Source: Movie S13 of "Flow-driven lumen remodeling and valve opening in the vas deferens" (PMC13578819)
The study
The authors apply phenylephrine (PE), an adrenergic agonist, to the surgically exposed vas deferens of isoflurane-anaesthetised adult male mice, image the living duct, and ask how signalling in its wall relates to tissue mechanics and sperm transport.

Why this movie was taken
It is one of three intravital two-photon movies, each following a different kinase (ROCK, PKA or ERK) after PE; this one is PKA. The mouse carries the PKAchu FRET biosensor (CFP donor, YFP acceptor). Hue shows the FRET/CFP ratio, a readout of PKA activity (warm colours are presumably higher; no colour key is in the frames); brightness shows FRET-channel intensity, i.e. biosensor level. The analysis concerns two smooth muscle layers, longitudinal (nearer the surface) and circumferential (deeper); they are not labelled in the frames. In vivo PE was 10 µL of 10 mM solution on the tissue surface. Single panel; printed clock 10 to 120 s, presumably counted from PE; 56 frames, so about 2 s apart if evenly spaced. Scale bar 100 µm.

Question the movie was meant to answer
Does PKA activity in the smooth muscle change after PE, and if so when and in which layer?

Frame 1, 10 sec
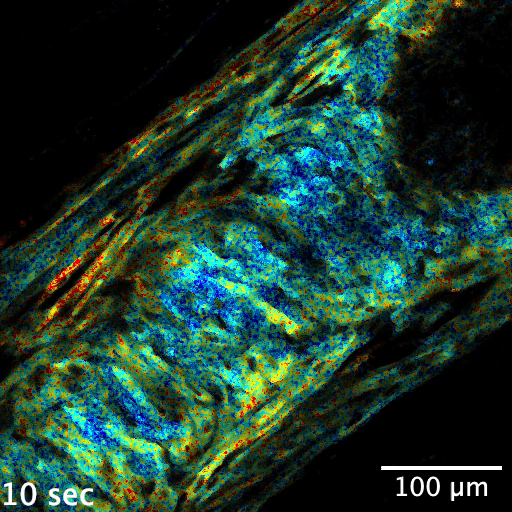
The vas deferens is a muscular tube that moves sperm by squeezing its lumen. Its wall has longitudinal muscle outside, which shortens the duct, and circumferential muscle deeper, which narrows it. At ejaculation, sympathetic nerves release noradrenaline and ATP onto this muscle. PE mimics part of that signal: in smooth muscle generally, α1 receptors act through Gq to raise calcium and activate myosin, with Rho/ROCK helping to sustain force. PKA, driven by cAMP, usually opposes contraction, so a PKA change here could be a brake or feedback rather than the trigger. At this dose, PE might also reach β receptors, which raise cAMP directly; in isolated mouse vas deferens, PE also releases noradrenaline from nerve endings (PMC9546997).

In this study's whole-duct recording of another mouse, PE straightens and shortens the exposed duct within about 5 s. If this clock also counts from PE, the muscle is probably already contracted at 10 s, although the single frame cannot show it.

The two layers can probably be told apart by fibre direction: slender bundles run along the duct on both flanks, presumably longitudinal muscle, while the interior has bundles lying across the axis, presumably circumferential. PKA activity is uneven, with the highest apparent ratios in some flank bundles and low ratios across much of the interior. The dimmest areas give noisy ratios. With no pre-PE frame, this pattern could be resting variation or an early response.

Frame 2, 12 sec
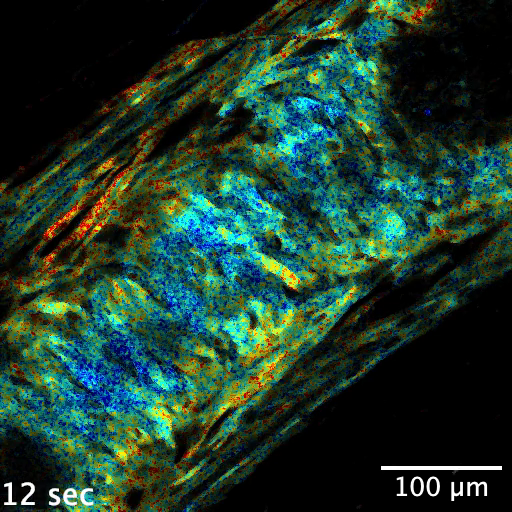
The duct wall has been displaced abruptly, with no clear matching change in PKA activity. In about 2 s the muscle moves roughly 40 µm obliquely, partly sideways and partly along its own axis. Landmarks in the flank and interior travel largely together and keep nearly the same spacing, so most of this is bulk movement rather than measurable local shortening or narrowing. A sharp kink in the upper flank is probably the tissue moving while the image was being scanned, not a bend in the muscle. Contraction elsewhere along the duct could be dragging this segment, as PE would be expected to cause, but breathing or handling could too.

The high-ratio flank bundles and the transverse interior bundle carry their signal with them, so these differences belong to particular cells or bundles. The interior's average ratio is unchanged. Scattered ratio changes come with altered fibre detail and probably reflect different tissue entering the optical plane. In this study's whole-duct recording the main shortening came within about 5 s of PE, so this slide may be a late part of a contraction that was already under way; it cannot date the start of contraction relative to PKA.

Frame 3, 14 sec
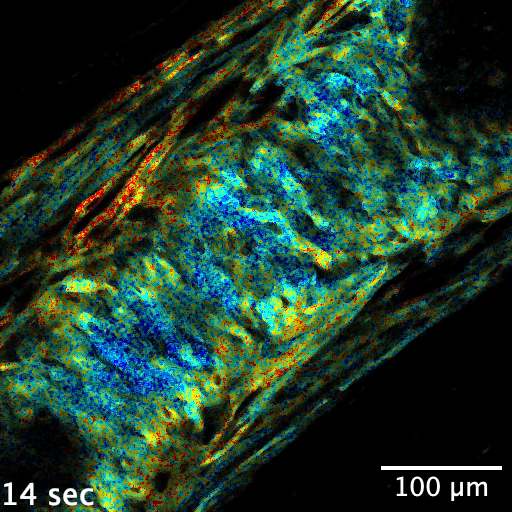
The duct wall is still being carried along, now almost purely lengthwise. Flank and interior landmarks slide together about 30 µm along the duct's axis, a little slower than before. A longitudinal pull from muscle contracting outside the field would probably do this, as PE should cause, and two successive displacements without a return fit a pull better than a single breath, though they do not exclude handling. Most landmark spacings change little and the duct does not clearly narrow, so strong circumferential shortening is not evident here.

PKA activity again shows no layer-wide change: high-ratio flank bundles and low-ratio interior patches travel with their tissue. The transverse bundle keeps a high ratio mainly at one end, and neighbouring bundles look more sharply separated. Because fibre detail changes there too, a slightly different optical section is likelier than PKA falling in that bundle.

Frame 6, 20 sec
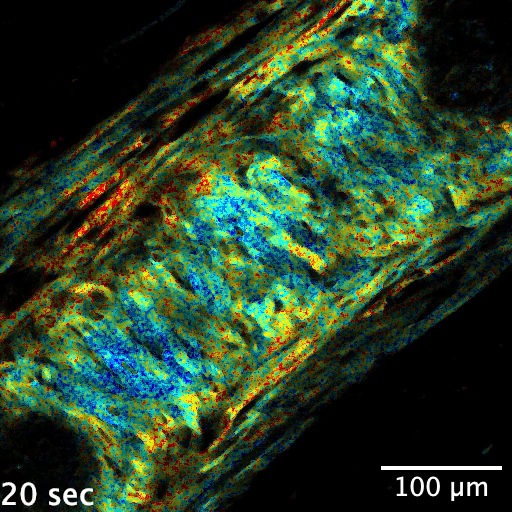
PKA activity has begun to rise in both presumed muscle layers, just as the duct stops sliding and holds its displaced position. From 14 to 20 s the interior's average climbs from about 39% to 48% of the displayed ratio range, after staying flat from 10 to 12 s. New fibre detail enters between 16 and 18 s, so part of the jump is resectioning; but the sections at 12 and 18 s resemble each other, and the later one reads clearly higher. Inner longitudinal bundles on the upper flank gain at least as much. Much of the lower interior stays low.

Not springing back makes a passing breath a less likely cause of the earlier slide, and fits sustained muscle pull, though a lasting shift from handling remains possible. The duct does not clearly narrow beyond a few percent. A rise that follows movement would fit feedback, perhaps through β receptors or calcium-sensitive adenylyl cyclase, rather than a trigger for contraction.

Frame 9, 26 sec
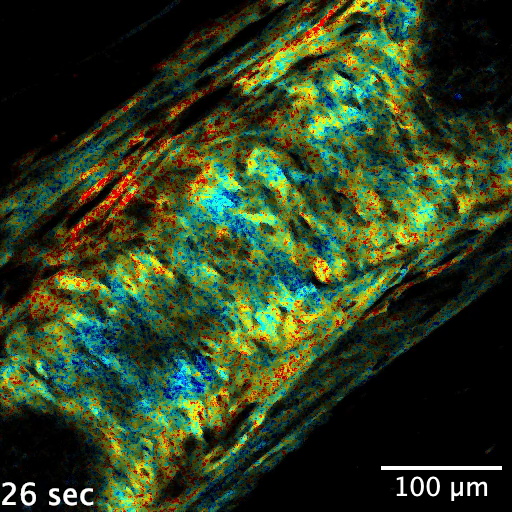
PKA activity now appears to be rising across much of the wall, most clearly in the presumed circumferential muscle. From 20 to 26 s the low-ratio territory shrinks in steps, leaving remnants in the mid and lower interior, while higher ratios spread near the interior's margins. The case is stronger than before because the duct stays nearly in place, and some recognisable structures, such as a wedge-shaped one beside the lower flank, gain ratio without moving far. Longitudinal bundles on the upper flank also read somewhat higher, but several started high, so their change is harder to judge.

Part of the interior change is still resectioning: by 22 s, sharp fibres in the lower interior give way to a dim, noisy patch, perhaps because the muscle is shifting in depth.

The duct does not narrow or relax visibly. A rise over seconds, after the main slide, fits cAMP feedback on contraction or direct β-receptor stimulation by the high PE dose; this movie cannot separate them.

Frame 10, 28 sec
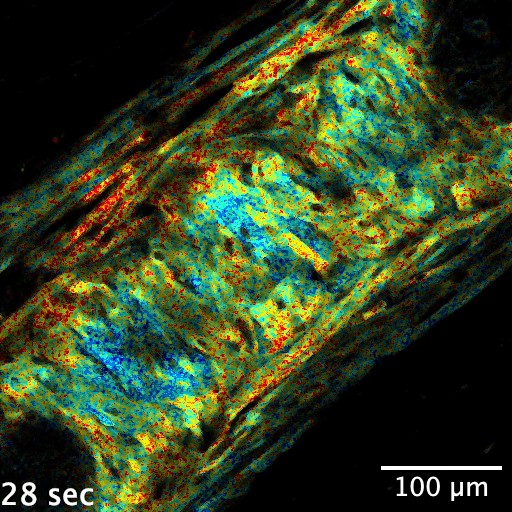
PKA activity keeps rising through the wall while the circumferential muscle shifts through the optical plane. The section at 28 s resembles the one at 18 s again, so these two can be compared fairly: over those 10 s the interior's average goes from about 47% to 57% of the displayed ratio range, and the inner longitudinal bundles on both flanks read higher too.

In the interior, a pair of rounded high-ratio profiles gives way to a sharply outlined strip about 45 µm long lying across the duct. It lies where the high-ratio transverse bundle was seen up to 20 s, so this is probably that bundle back in the plane, cut lengthwise, rather than a cell that switched PKA on. Muscle right beside it reads low, so PKA activity differs sharply between neighbours.

Low-ratio territory in the mid interior looks broader than at 26 s, but it comes back with the older section, so returning cells explain it better than a fall in PKA. The outline across the duct is about 3% narrower, mostly where outer fibres change, so it could be contraction or a shift in depth.

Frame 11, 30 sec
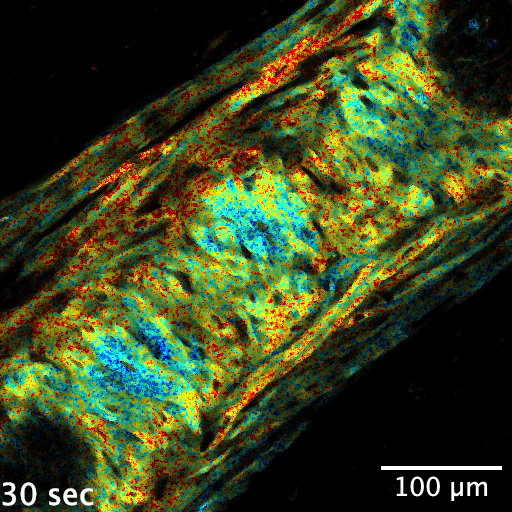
PKA activity climbs again across most of the wall while the section shifts further in depth. In 2 s the interior's average goes from about 57% to 62% of the displayed ratio range, with the transverse bundles at the upper end and the inner upper-flank longitudinal bundle gaining most; that longitudinal bundle stays recognisable, so its gain is not only resectioning. The sharply outlined high-ratio strip is gone, leaving mixed, mostly low-ratio muscle and a mid-interior patch that reads lower than before. That is easier to explain by a bundle leaving the plane than by PKA switching off.

In the lower interior, a dim, noisy patch resolves into transverse bundles separated by dark gaps. These are now better sampled and still read low in their core, so some circumferential muscle lags.

Fibre detail changes on both flanks as well as inside. The outline across the duct is also about 12 µm, or 4%, narrower, mainly because outer fibres leave the section. Circumferential shortening or movement in depth could do this; uneven contraction is a likely driver of either.

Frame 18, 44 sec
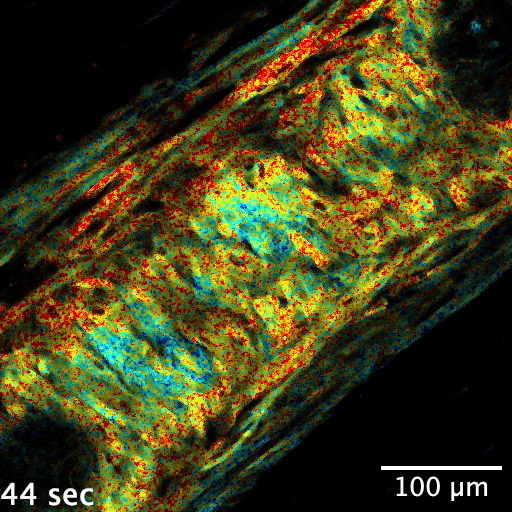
PKA activity continues to rise in the presumed circumferential muscle, more slowly than between 20 and 32 s. From 30 to 44 s the upper-end transverse bundles gain most, and the lowest-ratio bundles in the lower interior climb gradually to intermediate values, while their transverse alignment and some dark gaps between them stay recognisable. The mid-interior patch also shrinks. Because these regions stay nearly in place for most of the interval, resectioning explains little of this, though some fibre detail still shifts. Low-ratio cores remain in the mid and lower interior, so cells probably differ in timing or sensitivity.

The longitudinal muscle is divided: the inner upper-flank bundle had already become high by 30 s and gains little more, while the outer flank reads lower by 44 s, but with newly exposed fibres. The inner bundle therefore responded no later than most of the circumferential layer.

A climb over tens of seconds fits cAMP accumulating and PKA phosphorylating its targets, perhaps as a brake on contraction. The duct's section broadens by about 5% as outer fibres appear, while interior landmarks keep their spacing, so its mechanical effect is unresolved.

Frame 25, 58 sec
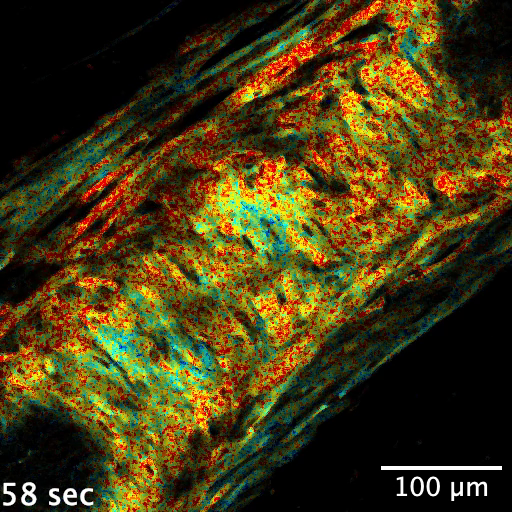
PKA activity continues to climb in the presumed circumferential muscle, now most clearly in the mid and lower interior, which had lagged. Their low-ratio territories shrink from the edges and their averages rise by about 10 to 13% of the displayed range between 44 and 58 s. Transverse bundles toward the upper end, already fairly high at 44 s, gain about half as much, and two blocky profiles near the lower margin keep rising slightly while keeping their shape and place. The muscle still wobbles through the optical plane: an oblique bundle beside the mid-interior patch blurs and returns more than once. Because the rise persists when similar fibre detail comes back, resectioning is a weak explanation for it.

Low cores remain, so cells apparently differ in timing, sensitivity or perhaps exposure to PE. Inner longitudinal bundles on the upper flank stay high and the outer flanks stay mixed, with no comparable rise; bundles already high may have little range left to report.

Continued accumulation fits sustained cAMP production, through feedback or β receptors. Muscle begins to fill the dim area at the upper end and more outer fibres appear, so the section is probably drifting slowly in depth; neither narrowing nor relaxation is shown, and a braking effect remains unproven.

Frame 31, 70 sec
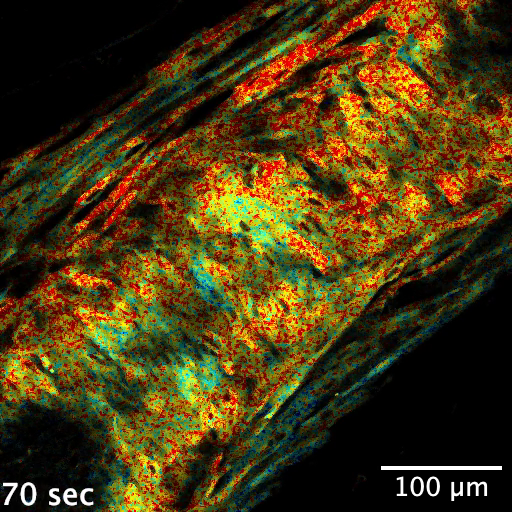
PKA activity is probably still rising in the presumed circumferential muscle, now mainly in the mid-interior patch that had lagged. Its core goes from low to mostly intermediate ratios by 70 s, unevenly at first and more clearly after about 64 s, while staying in place beside a recognisable oblique bundle. These cells may therefore be late rather than unresponsive, although some fibre detail shifts.

The lower interior is less informative. Its low-ratio territory breaks into smaller remnants around a dim area, so part of that loss is resectioning. A low-ratio strip about 45 µm long lies across the duct nearby; it appears, fades and returns, so it is more likely a bundle moving through the plane than PKA switching off.

Longitudinal muscle remains divided: some upper-flank bundles read higher, while the outer lower flank stays low, arguing against a uniform layer response. The duct does not narrow; its section looks slightly broader, but newly visible outer fibres prevent calling this relaxation.

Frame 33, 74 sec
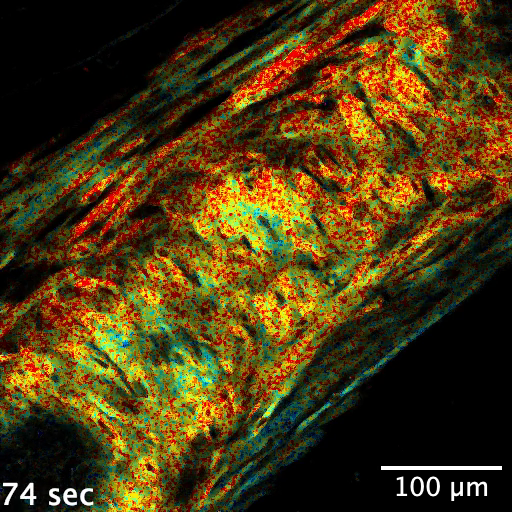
The circumferential muscle shifts abruptly through the optical plane, so this interval is a poor place to read small PKA changes. Little changes until 72 s. Then, within about 2 s, the oblique bundle beside the mid-interior patch loses its sharp outline, slender dark gaps open between transverse bundles, and the wide gap beside the lower flank largely disappears. The outline across the duct narrows by about 4% as dim outer fibres leave the section, while interior landmarks close up by only about 1%, so a depth shift, from uneven contraction or passive tilting, explains this better than true narrowing.

In the mid-interior patch, muscle toward the upper flank reads higher, but a low-ratio core now lies closer to the lower flank among newly visible gaps. These are probably different cells, yet the patch as a whole reads as high as it did at 70 s, so the late catch-up there does not depend on one optical section. The low-ratio strip also vanishes, as expected for a bundle leaving the plane.

The main high-ratio upper-flank bundle and the low outer lower flank persist, so the longitudinal muscle still shows no uniform PKA response.

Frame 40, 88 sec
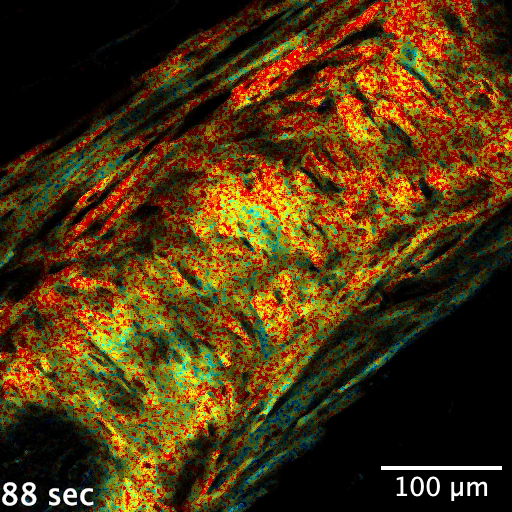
PKA activity in the presumed circumferential muscle is still creeping upward but has nearly levelled off. The tissue rocks between similar optical planes, so sections can be matched: between 78 and 88 s, which resemble each other well, the interior's average gains only about 1% of the displayed range, and sections 4 s apart hardly differ. The mid-interior low core and the lower interior gain a few percent over the whole interval, so the slowest cells are still catching up. Transverse bundles at the upper end are near the top of the display and change little.

A small low-ratio spot between the mid and lower interior appears at 76 s, goes by 78 s and returns at 84–86 s. It lies where the low-ratio strip was at 70–72 s, so it is probably the same bundle entering and leaving the plane while staying low, rather than pulsing PKA; perhaps it responds weakly.

The main upper-flank longitudinal bundle rises slightly, but the outer lower flank stays low. The duct neither narrows nor relaxes clearly, so the raised PKA activity still has no visible mechanical consequence here.

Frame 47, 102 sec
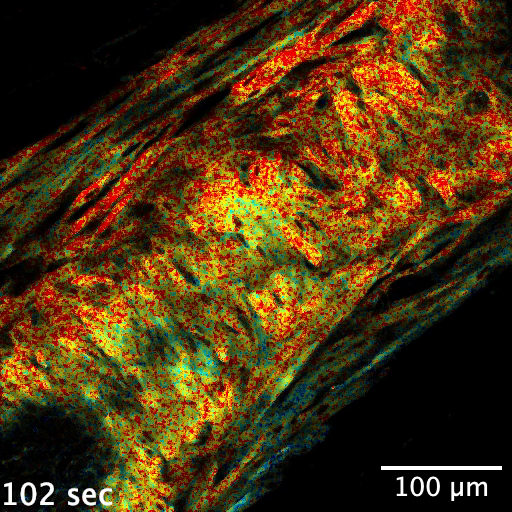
PKA activity in the presumed circumferential muscle is now on a plateau. Between similar optical sections at 92 and 102 s the interior's average is essentially unchanged, and both the broad transverse bundles near the upper end and the mid-interior patch hold their level. The upper end sits near the top of the displayed range, where further gains would be hard to see, but the mid and lower interior are below it and have also levelled. The lower interior keeps its low-ratio remnants, so these cells lag or respond weakly.

The muscle keeps rocking through the plane: an oblique high-ratio bundle beside the mid-interior patch is clear at 92 s, recedes by 98 s and returns by 102 s, and the small low-ratio spot comes and goes. At 2 s per frame, breathing would be sampled too slowly to follow and could produce such irregular returns; slow rhythmic contraction is not needed. The spot's behaviour fits a bundle crossing the plane rather than PKA pulsing.

Upper-flank longitudinal muscle stays high, while the outer lower flank stays low. The duct neither clearly narrows nor relaxes.

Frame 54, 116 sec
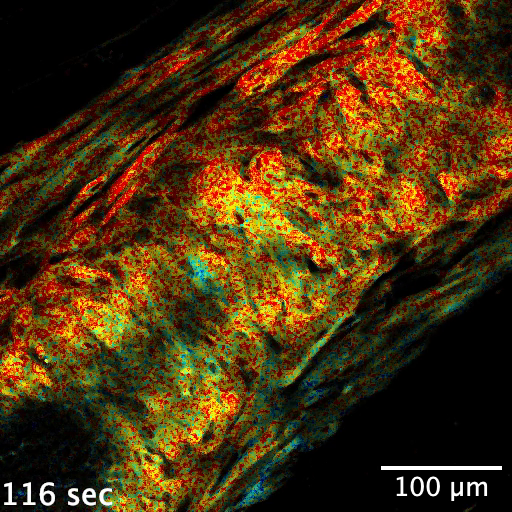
PKA activity in the presumed circumferential muscle stays on its plateau, consistent with cAMP production and breakdown coming close to balance. When similar fibre detail is in the plane, as at 104 and 112 s, the interior's average gains only about 1% of the displayed range, most visibly as a smaller mid-interior low core. The lower interior keeps low-ratio remnants, and its dimming there makes any gain uncertain.

The small low-ratio spot reads low at 104, 108, 112 and 116 s and higher in the frames between, always in the same place beside higher-ratio muscle. The surrounding fibre detail alternates with it, so the tissue is switching between two depths every frame. That fits one bundle crossing the plane, with breathing sampled too slowly as the likely cause of the rocking, and the bundle's persistently low reading suggests a weak response.

Inner upper-flank longitudinal bundles stay high and the outer upper flank reads higher, though its fibres change, while the outer lower flank stays low. The duct's outline is not narrowing, and no relaxation can be told from the slow appearance of more outer fibres, so no braking effect is visible.

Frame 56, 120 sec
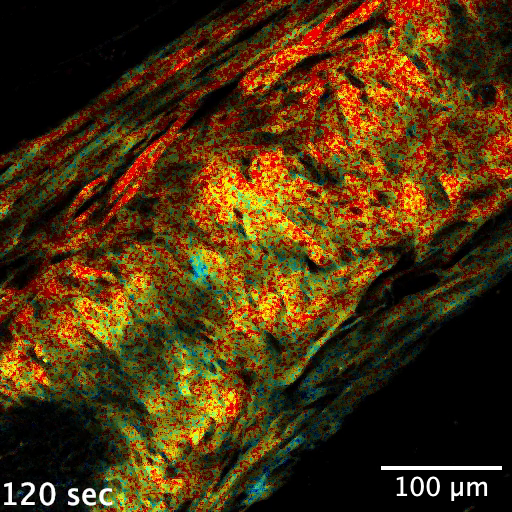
PKA activity in the presumed circumferential muscle holds at its plateau, with no change from 116 to 120 s larger than the flicker between frames. The upper-end transverse bundles stay high, the mid-interior patch stays mixed, and the lower interior keeps its low remnants. The small low-ratio spot shrinks at 118 s and returns at 120 s in the same place, again fitting a weakly responding bundle crossing the plane. Gaps between transverse bundles and beside the lower flank look sharper at 120 s, but the outer contours hardly move, so this is probably local rocking rather than relaxation.

Overall, the rise in this layer begins at about 14 to 18 s, as the main slide ends, is half complete near 30 s and is nearly flat after about 85 s. That timing fits feedback or β-receptor drive better than a trigger for that movement. The inner upper-flank longitudinal bundles rose too, the one that started low becoming high by about 30 s, while the outer lower flank stayed low. With no pre-PE frame, an earlier response cannot be excluded.

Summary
The vas deferens wall is probably seen here as longitudinal bundles on both flanks and transverse circumferential bundles between them. PE should contract this muscle through α1 receptors, while cAMP-driven PKA usually opposes contraction. In the study's whole-duct recording of another mouse, PE shortens the duct within about 5 s, so this view probably opens with the muscle already contracted. From 10 to 14 s the segment moved obliquely, then lengthwise, and it stayed displaced. Contraction outside the field probably pulled it, but handling cannot be excluded.

PKA activity was flat from 10 to 12 s, began to climb between 14 and 18 s, was half way to its final level near 30 s and about 90% there by 60 to 70 s; after about 85 s it barely changed. That shape is expected if cAMP production and breakdown neared balance, though the highest regions also approach the top of the display. The muscle kept rocking through the optical plane, but matched sections, such as 12/18, 18/28 and 44/58 s, show the rise. The section's outline lost about 7% between 26 and 30 s, then broadened slowly as outer fibres appeared. Interior landmarks kept their spacing within about 5%, so neither narrowing nor relaxation is established.

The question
The movie answers this partly. PKA activity rises in the presumed circumferential muscle over tens of seconds. The rise is not confined to it: an inner upper-flank longitudinal bundle becomes high by about 30 s, sooner than the mid and lower interior, whose low cores are still catching up at 70 to 85 s. Other upper-flank bundles were high from the start, and the outer lower flank stays low. In the companion ERK movie the displayed ratio hardly changes until about 26 s and then climbs mostly after 40 s, so the early PKA rise is not something every FRET sensor reports after PE. Without pre-PE frames, a vehicle control or layer labels, the true onset, PE dependence and layer specificity remain unproven.

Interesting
1. The interior's margins and inner flank bundles reach high PKA before its mid and lower cores, yet the outermost lower flank stays low. Inward spread of PE or of a released signal could explain the first but not the second; the outer fibres may differ in receptors or adenylyl cyclase, or may not be muscle. Confidence is moderate for the pattern, lower for the outer flank, where the biosensor is dim. Forskolin would test whether those cells can respond, and receptor and muscle staining could follow.

2. One small bundle stays low to 120 s beside high-ratio muscle, reappearing in the same place whenever the plane returns. Neighbouring bundles may differ in coupling or sensitivity. Confidence is moderate for the unevenness and low for its cause. Volumetric imaging with a phosphorylation-dead biosensor would exclude plane and optical effects.

3. PKA rises after the probable contraction, yet no relaxation follows. It may limit further contraction or act on other targets. The cAMP could come from β receptors reached by high-dose PE, or from noradrenaline that PE releases from nerve endings, as in isolated mouse vas deferens (PMC9546997); postjunctional β2 receptors can inhibit ATP-evoked contraction in the vas (PMC3749770). α1A receptors themselves raise cAMP in rat-1 fibroblasts (PMC548263). Confidence in the order is moderate, and in the mechanism low. Prazosin, propranolol and PKA inhibition, with diameter measured, could separate these.

